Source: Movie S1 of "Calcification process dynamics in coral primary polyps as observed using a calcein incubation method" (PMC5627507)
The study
The authors keep newly settled primary polyps of the coral Acropora digitifera, which have no symbiotic algae, in seawater containing the dye calcein and film living tissue by confocal microscopy to study how the skeleton is made. Larvae were induced to settle on a glass-based dish with the peptide Hym-248.

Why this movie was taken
It is the long time-lapse of the bottom of one polyp on the glass, in continuous 100 µM calcein, at about 26 °C. Imaging began about 6 h after Hym-248 was added. There is one panel and one channel. Green is calcein: it labels seawater and extracellular fluid, including the subcalicoblastic medium (the fluid between tissue and skeleton), and is built into calcium carbonate as it is deposited, which looks bright green. It does not cross cell membranes, so tissue looks dark. Spinning-disk confocal, one image every 10 min; the printed clock (h:min:s) runs from 0 to about 49 h 51 min. Scale bar 100 µm; the strip at the right is the intensity scale.

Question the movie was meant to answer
Where and when does calcein signal change at the base of the polyp, and how do any mineral deposits and the fluid spaces relate to each other over time?

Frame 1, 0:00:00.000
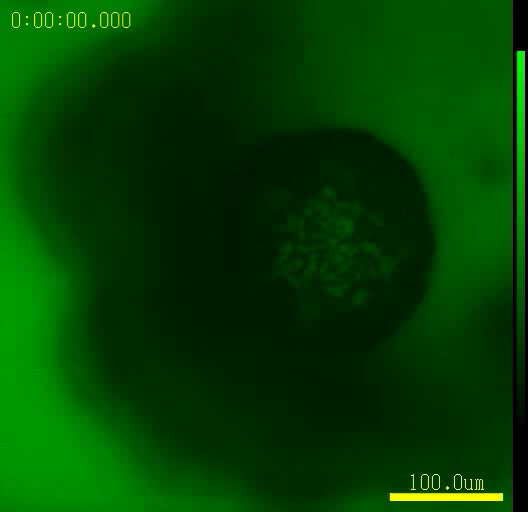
A newly settled coral polyp is a two-layered sac, ectoderm outside and endoderm inside, fixed to the glass by its aboral end. In corals generally, the basal ectoderm becomes the calicoblastic epithelium: it encloses a thin fluid layer, supplies it with calcium and carbonate, raises its pH and secretes organic matrix, so that aragonite forms outside the cells. Calcein cannot cross membranes, so dye beneath the tissue would report fluid reaching that space, probably between cells, and dye locked into growing crystals would report deposition. The film can therefore show whether fluid pockets precede, surround or follow mineral.

About 6 h after the settlement cue, the animal seems only partly spread. A sharply bounded dark disc, nearly 200 µm across, is probably the basal tissue pressed to the glass; the broader blurred shadow is probably the rest of the body, lying above the focal plane and excluding the dyed seawater. Within the disc, a central patch about 100 µm wide holds a faint, granular mesh dimmer than the seawater. It may be calcein in small pockets under or between basal cells, although dye taken up in vesicles or tissue autofluorescence could look similar. Nothing yet shows the bright, compact signal expected of calcein-labelled mineral, so detectable deposition has apparently not begun here.

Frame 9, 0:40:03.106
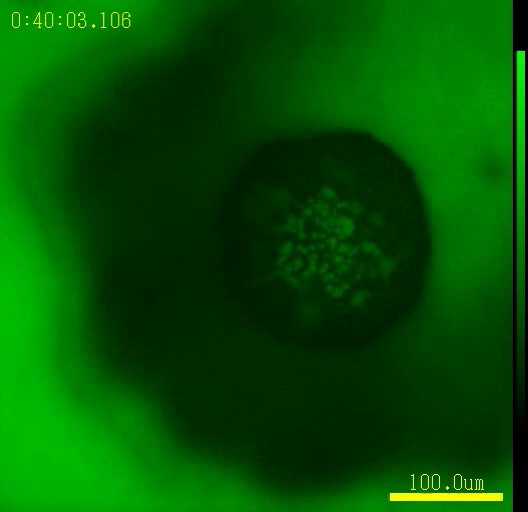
The polyp's body flexes while its base stays fixed to the glass, showing that attachment is already firm. Over 40 minutes the blurred outline of the overlying body changes shape repeatedly, indenting, bulging and at about 25 minutes fading before darkening again, probably through contraction of its epitheliomuscular cells. The basal disc keeps nearly the same width, so the foot is not yet spreading. Its whole rim is now distinct, probably because more dyed seawater lies beneath the overhanging body.

Within the disc, the central calcein mesh is brighter and more sharply granular, yet its main clusters hold their places. That stability suggests pockets trapped under or between attached basal cells, and weakens the idea of freely moving vesicles. The surrounding seawater brightens too, so dye equilibration or a change in focus or excitation could explain much of the rise. Mesh signal still does not exceed that of open seawater, so these granules are not yet evidence of mineral.

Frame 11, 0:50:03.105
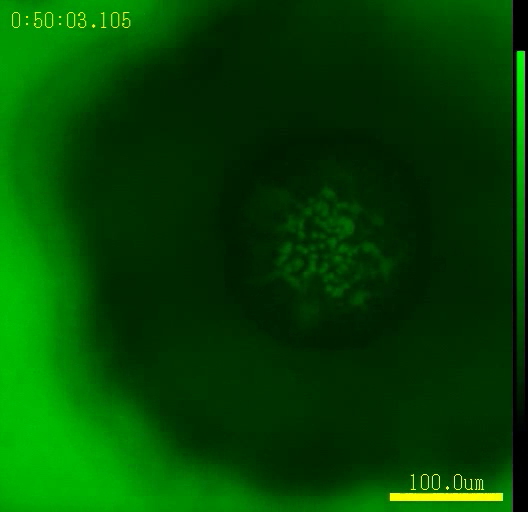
The polyp's body rises off its anchored foot and then settles down around it, changing how much seawater lies between body and glass. At 45 minutes dyed seawater rings almost the whole basal disc. By 50 minutes the body's shadow covers nearly all of that ring, so the disc margin almost disappears into it. Relaxation and contraction of the body wall probably drive this, possibly as a step toward flattening, but the disc itself stays about 180 µm wide and has gained no visible ground on the glass.

The central calcein mesh keeps its granule pattern throughout and dims only slightly, although the adjacent seawater signal collapses. Most of its light therefore comes from the base itself, consistent with dye held in pockets under or between basal cells. It is still dimmer than open seawater, so there is no sign of mineral. The earlier brightening beside the disc now looks better explained by body lifting than by dye equilibration.

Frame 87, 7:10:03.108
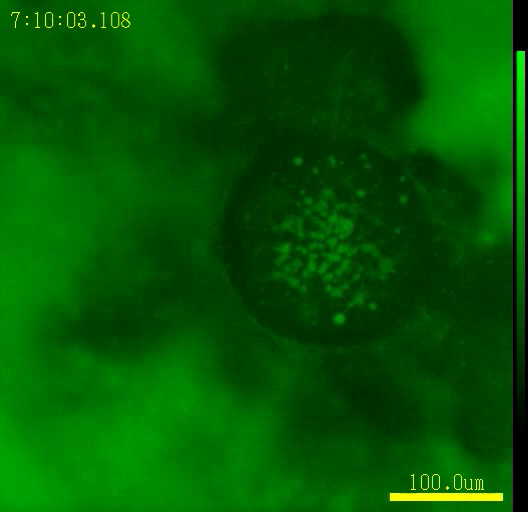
The polyp is spreading, apparently by bringing new tissue down around its first foothold rather than widening it. Its body keeps lifting and resettling: dyed fluid floods in around the foot and clears again within a few minutes, strongly at 0:55 and 1:05, then more weakly at about 3:15, 4:35 and 5:25. Muscular pulsing probably drives this. Meanwhile the body's edge creeps outward until about 6 h, its shadow pushing back the seawater, as expected of a flattening polyp. From about 6 h fluid stays beneath much of the body, and by 7:10 a dark lobe reaches about 100 µm beyond the disc. Its sharper edge and fine calcein specks suggest tissue close to the glass, with a smaller extension on a neighbouring flank. The original disc stays about 180 µm wide, and whether the lobe is firmly attached remains unclear.

Inside the disc, the central mesh keeps its pattern while brightening by about 40%, strengthening the case for pockets held in place and slowly gaining dye. Separate puncta appear in the formerly dark outer zone, sparse at 3–4 h, then more numerous, and some rounded and a few micrometres across by 7:10. Uptake vesicles described in other corals are under 1 µm [PMC7032929], so the larger puncta are more probably fluid pockets; early mineral is possible, but none clearly outshines seawater.

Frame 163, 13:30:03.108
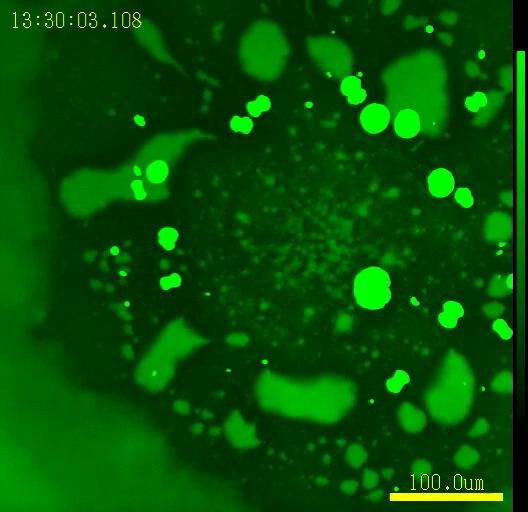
The polyp has begun to calcify beneath its newly flattened base. Between 7:10 and 9:15 its body settles around the original foot. Some fluid is trapped as tissue closes, but several large pockets open only from about 8:10, beside the foot, under tissue that had already darkened, and fill within about 20 min. They probably fill through paracellular routes; an impermeant dye reaches this space in about that time in the same species [PMC5241827]. One pocket loses two thirds of its area between 10:00 and 10:20, the time by which the old disc margin has largely merged into a broader base.

The first clear mineral, a speck brighter than seawater from about 7:50, lies inside the old disc but outside any visible pocket. About 34 deposits can be counted by 13:30; only about four begin inside a resolved pocket, and most lie in a rough ring outside the disc. They hold position and enlarge as dumbbells that round up, consistent with spherulitic growth; the first reaches roughly 35 µm. A visible pool is therefore not required. In another coral, crystals likewise lie under tissue in close contact with the glass as well as at the edges of lifted epithelium [PMC3103511]. A fluid film too thin to resolve probably supplies ions there.

The dim central granules become finer and more diffuse rather than growing like crystals, arguing against their being early mineral.

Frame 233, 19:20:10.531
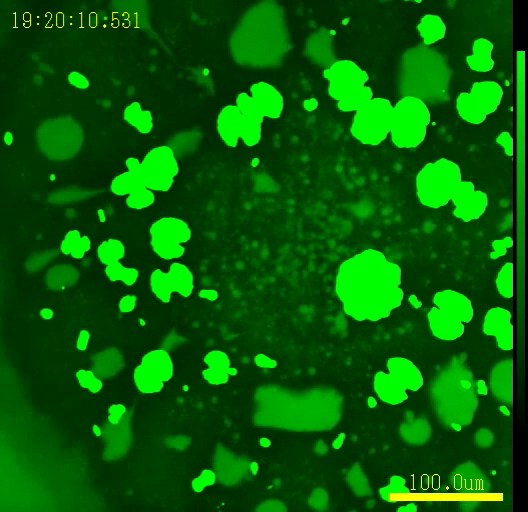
The polyp keeps depositing mineral as its base spreads. Its edge advances over the glass, and about 35 new specks appear, many in the freshly covered margin outside the earlier ring and none within the old foothold; about seven begin inside visible pockets. Existing deposits stay fixed and grow; the largest widens from about 35 to 60 µm, roughly 2 µm/h in radius and somewhat faster toward the bare centre. Dumbbells become notched, lobed spherulites, and neighbours grow into contact. Some specks beside large crystals barely enlarge, so growth probably depends on local supply or crystal orientation.

Fluid pockets are more changeable. One long pocket splits around its deposits by 14:30, and another shrinks to a remnant while the crystal inside grows to about 35 µm. A pocket near the margin opens at about 15:30 without mineral and gains a speck by about 16:10, so there fluid comes first. From about 18:30 several pockets contract together within some 20 min, the largest by about 40%, while one nearer the margin swells and the crystals show no matching jump. Aragonite holds thousands of times more calcium than an equal volume of seawater, so pocket contents alone could not build these crystals; the calicoblastic cells probably keep replenishing ions. Such abrupt, shared shrinkage more likely reflects tissue movement or drainage than fluid consumed by mineral.

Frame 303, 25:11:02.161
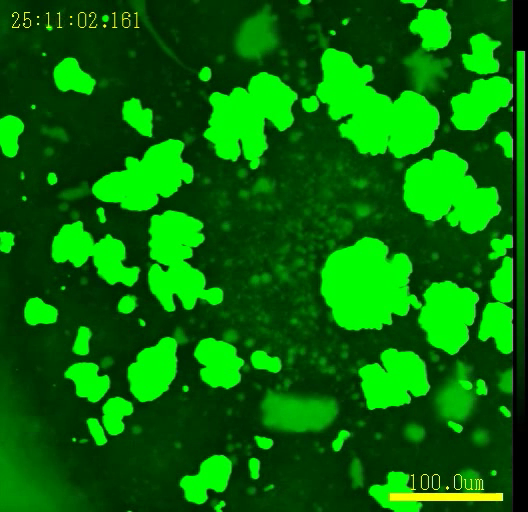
The polyp keeps building mineral while its visible fluid pockets drain or close, so growth does not depend on large pools. The largest spherulite widens from about 60 to 80 µm, slightly slower than before: its face toward the bare centre still advances at about 2.2 µm/h, but the side toward its nearest large neighbour gains only about 1.2 µm/h. Neighbouring deposits fuse, and several engulf or touch nearby specks, turning isolated crystals into a broken ring around the still nearly bare centre. New deposition sites become scarce, about nine against 35 in the previous interval, all in the outer tissue as its margin advances.

Pockets disappear mainly toward the margin. One about 40 µm across swells until about 20:45, shrinks to a remnant by 22:16 and leaves no mineral, strengthening the case for drainage or tissue movement. Meanwhile, specks within a persistent pocket barely grow, whereas pocket-free deposits enlarge strongly. The calicoblastic epithelium therefore probably feeds the crystals locally through a thin, unresolved fluid film. Closer apposition of tissue to glass could squeeze out the pools, although blurred pocket edges also allow some fluid to lie out of focus.

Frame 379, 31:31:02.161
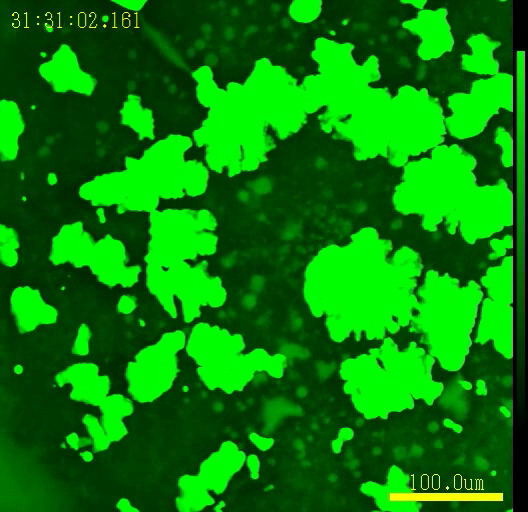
The polyp is joining separate spherulites into larger plates, probably the start of a basal plate, while its visible fluid pools keep shrinking. The largest deposit widens from about 80 to 100 µm, but unevenly: the face toward the bare centre advances at about 2.5 µm/h, while the side toward its nearest large neighbour gains under 1 µm/h. Above the centre, deposits bridge into a long arc; others fuse in pairs, and the ring encroaches on a centre with no clear new mineral. The largest crystal's central side stays fairly smooth, but its sides facing neighbours become fingered, leaving narrow dark gaps. Competition for ions, or tissue and matrix between the fronts, could explain this.

The roughly 70 µm pocket below the centre contracts to about half that width without leaving mineral, and pockets near the top disappear, again favouring drainage or tissue movement. Small dumbbells beside another shrinking pool barely grow. The central granules fade, while dim rounded spots become more numerous toward the margin, perhaps small fluid pockets or vesicles. A few new deposits still appear there.

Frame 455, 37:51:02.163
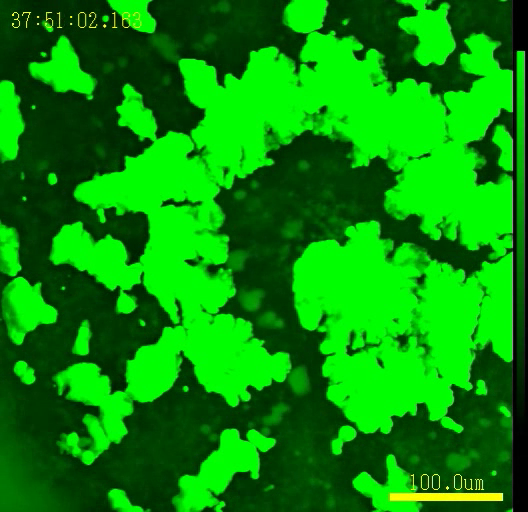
The polyp is consolidating its skeleton: neighbouring plates join, so the ring around the still mineral-free centre is now nearly closed except for a narrow gap and a wider opening opposite the long arc. The largest deposit's inward face advances about 10 µm, while its neighbour's free edges gain slightly more. Their facing fronts bridge by about 35:46, leaving dark slots that close slowly. Crowded fronts probably compete for ions or retain tissue and matrix. Intermediate calcein signal in some gaps may be thin mineral or mineral above the focal plane.

Fluid pockets still turn over rather than only shrinking. The old pocket below the centre dwindles and partly re-expands, while another takes shape near a plate tip by 33:36 and persists without visible mineral. A dim, fluid-like streak fades as an adjoining mineral lobe grows toward it, so local fluid might help there. Several isolated outer specks hardly enlarge, however, suggesting that calcification is uneven across the base. Many rounded dim spots toward the margin also fade.

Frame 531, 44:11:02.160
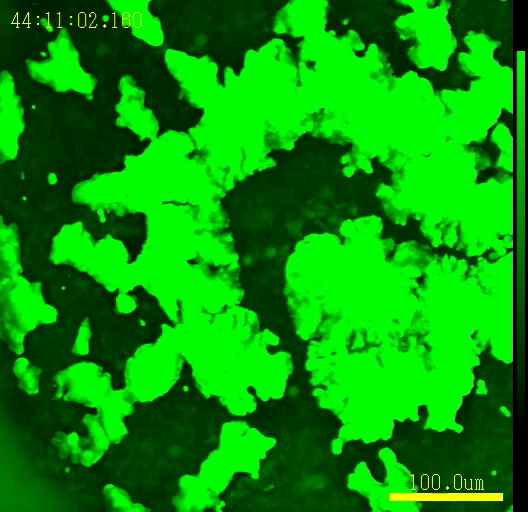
The polyp keeps joining its plates into a nearly continuous basal skeleton, while the calcein pools in the remaining gaps empty. Facing fronts narrow the smaller gap in the ring to a thin, broken slit by about 41 h. The wider opening halves from roughly 30 to 15 µm, almost entirely because one plate advances. Peripheral deposits also fuse with each other and with the long arc. The largest plate's inward face gains about 8 µm, or 1.3 µm/h, slower than the roughly 1.6 µm/h of the previous interval, whereas its fused neighbour gains about 12 µm.

The pool at the plate tip persists to 41:01, then collapses to a remnant by 42:06 without leaving mineral. The tip beside it barely advances, which weakens the idea that visible fluid locally promotes growth; pools below the centre also fade. Drainage or tighter tissue contact probably explains both losses, with calicoblastic cells feeding growing edges through an unresolved fluid film. The centre still gains no clear isolated deposits, and many outer specks remain stalled.

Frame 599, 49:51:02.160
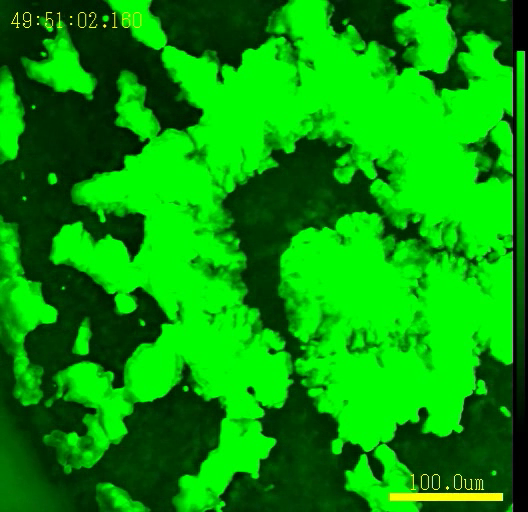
The polyp ends the film still welding its plates into a basal skeleton, with no large calcein pool left beneath the tissue in view. The wider opening in the ring narrows from about 15 to 4 µm at its tightest, again because one front, frayed into small fingers, advances while the opposite edge stays put. The deposit below the ring meets it by about 47–48 h, and the dark seam between them then brightens almost to the level of the plates, so this junction is filling with mineral. The smaller slit is bridged at more points.

Growth in the plane is now slow and its new edges are faint. The fully bright mineral hardly spreads, while a fringe of intermediate calcein signal widens along the plate margins, probably thin mineral or mineral just above the focal plane. The largest plate's inward face gains only about 5 µm in 5.7 h, continuing its slowdown, while lobes from its neighbours also encroach on the centre. Remaining dim central spots fade without becoming mineral, further separating them from crystal precursors. Peripheral clusters near the polyp's margin enlarge and join, yet many small specks remain stalled. Growth without visible pools fits calicoblastic cells supplying selected fronts through an unresolved fluid film, though the movie cannot show that transport directly.

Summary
A newly settled coral polyp makes skeleton outside its cells, beneath the basal epithelium known from other corals as calicoblastic. At first the polyp stands on a foothold about 180 µm wide, with dim calcein granules at its centre, while its body lifts and resettles. By 7:10 it is laying further tissue around this foot, and puncta appear inside. The first clear mineral appears at about 7:50. Between about 8 and 20 h the base broadens, fluid pockets open, reshape and drain, some within 20 min, and about 70 deposits start, nearly all outside the old foothold. They grow as dumbbells that become spherulites. The largest advances toward the bare centre at 2–2.7 µm/h until about 31 h, then slows, while its side facing its nearest large neighbour slows much earlier. Few deposits start after 20 h. Large pockets mostly shrink from about 18:30, and from 25 h deposits fuse into plates. By 49:51 a nearly continuous ring surrounds a shrinking bare centre, and no large pool remains in view. Calicoblastic cells probably feed growing fronts through an unresolved fluid film.

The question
The movie answers this partly. It shows clearly where and when mineral appears: none at 0:00 or 7:10, scattered deposits around a nearly bare centre at 19:20, joined plates at 37:51 and an almost closed ring at 49:51. Fluid pockets are plentiful at 19:20, few at 37:51 and absent as large pools at 49:51. Only about 11 of 69 deposits counted by 19:20 begin inside a resolved pocket; in some, fluid clearly comes first. Most begin and enlarge without one, and several pockets vanish leaving no mineral. Visible pools are therefore neither required nor sufficient for deposition. In the same species such pockets are more alkaline than seawater, and crystals were seen to replace them [PMC5241827]; here many drain instead. Ion supply remains unresolved, because a thin fluid film, the route of dye entry and fluid above the focal plane cannot be distinguished here.

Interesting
First, the centre gains almost no new deposits, although plates from its edges invade it. Only two of the first 69 deposits start inside the original foothold. Perhaps the first-attached cells differ in fate or matrix. The bare zone is clear, the cause uncertain. In situ hybridization for calicoblastic genes, plus repeats in many polyps, would test this.

Second, several specks present at 19:20 barely change by 49:51 while other deposits expand greatly. Local ion supply, inhibitory matrix or crystal orientation could decide which grow. Stalling is well supported in this plane, but upward growth could be hidden. Sequential dye pulses with z-stacks, then electron backscatter diffraction, could separate these.

Third, facing fronts become fingered, and some dark seams persist after plates meet while others fill in, perhaps through ion competition or trapped tissue or matrix. The pattern is clear, but the explanation is a guess. A membrane dye with live pH imaging, then electron microscopy and matrix staining of the same seams, could test it.

